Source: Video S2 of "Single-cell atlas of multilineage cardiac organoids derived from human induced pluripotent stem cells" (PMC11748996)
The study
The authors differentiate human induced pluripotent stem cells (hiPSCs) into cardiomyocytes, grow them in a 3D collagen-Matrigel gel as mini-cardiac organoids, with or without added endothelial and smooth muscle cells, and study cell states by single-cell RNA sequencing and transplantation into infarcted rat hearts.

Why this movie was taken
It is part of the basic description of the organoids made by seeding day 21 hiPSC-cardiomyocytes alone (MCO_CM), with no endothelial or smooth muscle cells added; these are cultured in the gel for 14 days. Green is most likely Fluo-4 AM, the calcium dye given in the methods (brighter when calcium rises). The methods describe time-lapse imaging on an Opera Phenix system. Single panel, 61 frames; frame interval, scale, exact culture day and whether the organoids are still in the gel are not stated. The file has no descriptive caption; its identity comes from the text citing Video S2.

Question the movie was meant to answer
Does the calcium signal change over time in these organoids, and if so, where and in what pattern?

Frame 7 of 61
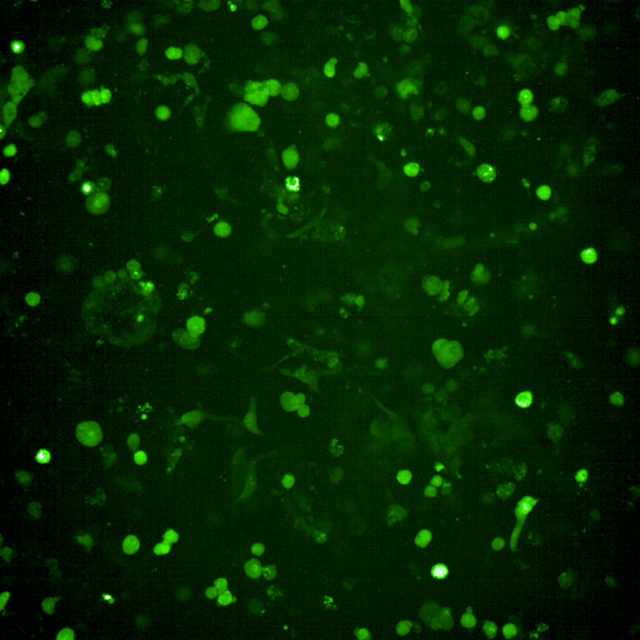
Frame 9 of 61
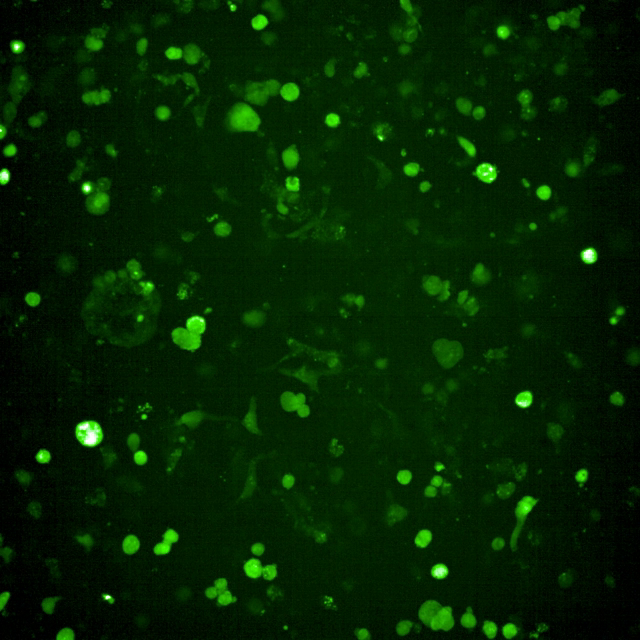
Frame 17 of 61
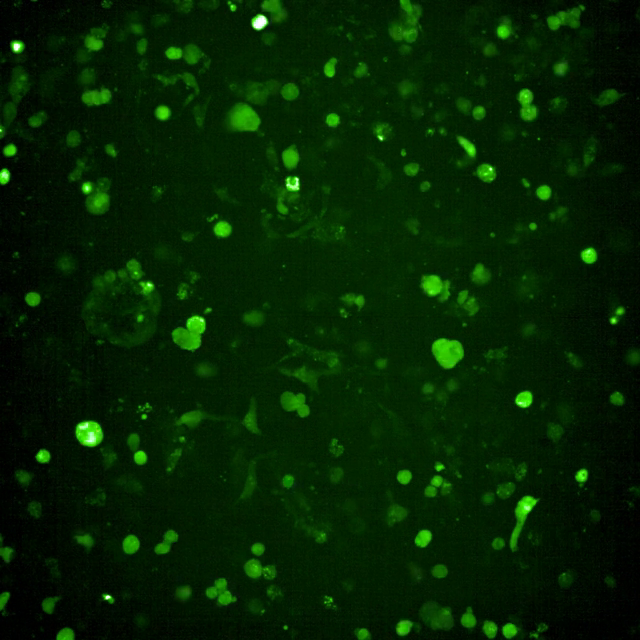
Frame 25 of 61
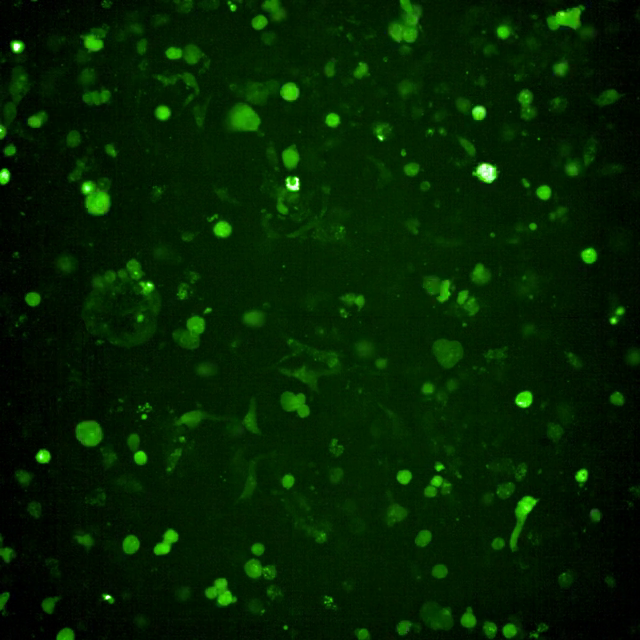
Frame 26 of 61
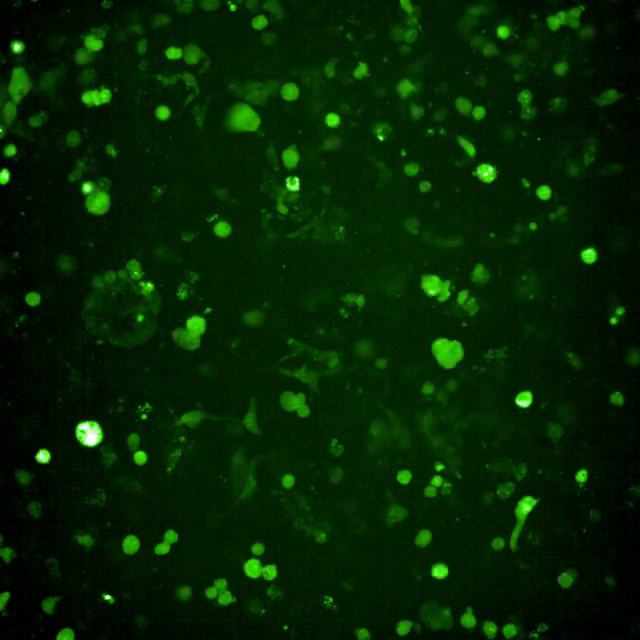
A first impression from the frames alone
Distant, dim spread cells share one brief calcium rhythm while rounded neighbours keep their own. Seen: these separated cells brighten in the same frame step at 7, 21, 26, 37 and 53, more faintly at 12, 16, 42, 49 and 59, and fade together by the next frame (7-8, 37-38, 53-54). Rounded clusters between them do not join, and the central spindles stay flat. Known: gap junctions can synchronize connected cardiomyocytes. Inference: a thin, partly out-of-focus network could lie under or through the population of isolated pacemakers, with the strand as one visible piece. A shared outside trigger or a sheet at another depth is also possible.

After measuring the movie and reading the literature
Scattered dim heart cells beat together
In one movie of gel-grown heart cells, 21 separate dim patches scattered across the view brighten with calcium in the same instants, while nearly all the compact bright clusters among them flash at other times; whether the patches are physically joined was not tested.

What could not be tested comes first. One focal plane, unknown depth and slow sampling mean that physical connection, gap junctions and conduction were not tested, and there is no second movie of this condition.

What is seen is robust. Dim patches at the left edge, top, upper right, right of centre, lower right and lower left brighten in the same single frames. Of 21 patches, all rise at frames 7, 37 and 53, and 16 rise in all five strong events; weaker events reach only 8-17 of 21. Fixed regions correlate at 0.91-0.98 with the left-edge cells, while the large organoid, the brightest cluster and the central spindles sit near zero. Larger patches still match when the three strongest events are removed, and shifting traces in time destroys the match. Background does not rise. A real artefact exists in this movie, a two-level flicker probably from focus, but it is unrelated to these events and removing it leaves the map nearly unchanged.

The contrast with neighbours also holds, with limits. None of 44 active compact bright regions joins, and 8 of 102 active compact blobs do. Only 46 of those 102 show clear peaks, so independent beating is supported for a minority, not for every rounded cell. The reader's contrast of spread against rounded fails as a rule: among 36 dim elongated or irregular objects, 11 join, 11 are active without joining and 10 are flat.

The likeliest cause is ordinary cardiac coupling by contact, largely out of focus. The authors' 2D culture shows such cells share one beat when connected, and event-averaged images show a lattice-like patch, a process and a curved strand. Against this, members never merge into one piece, even at a permissive threshold. A sheet on a surface would explain the data as well as a web through the gel. Mechanical entrainment has precedent; small shifts at the left edge leave it open, but most embedded neighbours ignore the rhythm. Regional amplitude differences hint at delays but give no direction.

The paper calls the movie's calcium influx rhythmic and says no more. The figures viewed and the legends S1-S10 contain no synchrony analysis of this condition; the supplementary pictures could not be displayed. Synchrony between separated aggregates is known, as is bridging by fibroblasts. What remains is the coexistence, in one gel, of a field-wide synchronous set and compact clusters that do not join. Ten searches did not find it. Fast z-stacks with a gap-junction blocker would decide.

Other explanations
(1) An attached sheet on the well bottom or gel surface rather than a network in the gel: same coupling, about half of the main explanation; not separable, depth is not stated. (2) Mechanical entrainment through the gel without contact: about 15%. For: spheroids sharing a movable plate synchronise without contact (PMC8313529); a left-edge shift of 0.193 px at events against 0.070 otherwise, and seed correlation -0.38 with whole-frame y shift, though both may come from the brightening itself. Against: 0.081 vs 0.069 px near the lower-right patch, and 37 of 45 active compact blobs near members do not join. (3) Shared soluble or electrical trigger: about 10%; it would have to spare neighbours, and none is described in the passages read. (4) Illumination, scatter, codec or repeated frames: under 3%. (5) Focus flicker: real in this movie (two groups of distant cells, r=-0.98) but unrelated to the events (r=-0.05, 0.06), overlapping 0.04% of members; removal leaves the map nearly unchanged (Jaccard 0.94). (6) Chance locking of similar rates: very unlikely given irregular intervals and the shift test.

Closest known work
Nearest, PMC8370973 (opened): neighbouring hiPSC-CM aggregates in co-culture with pre-epicardial cells form a connected network with synchronous calcium at separate points. Same: synchrony between separated cardiomyocyte masses. Left as new: a synchronous set interleaved with compact clusters that do not join, in a CM-only seeded gel. PMC3123623 (opened): cardiomyocytes joined by fibroblasts synchronise with 0.7-6 ms delay; defined on-chip chains. PMC8178324 (opened): clusters synchronise on attachment and recover on separation; isolated cells vary widely. PMC3829928 (opened): rat cardiomyocytes in collagen/Matrigel start oval and extend processes to contacts over 7 days; no coexisting rhythms in the passages read. PMC8313529 (opened): mechanical synchrony without contact. PMC517946 (abstract only): asynchronous isolated cells synchronise after contact.

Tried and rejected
Spreading as the rule for membership: rejected, 11 of 36 dim elongated or irregular objects join, 11 are active without joining, 10 are flat. Other long-range synchronous groups: two sets of distant cells at r>0.8 proved to be an opposite-sign two-level flicker, probably focus jitter. Conduction direction: first PCA was dominated by one contaminated tile; on 57 clean tiles no convincing direction. One visible joined network: not found at any threshold. Video S1 has 8 peaks in 61 frames and Fig. 1E 8 peaks in 20 s, about 0.33 s per frame there; applying that to S2 is a guess.

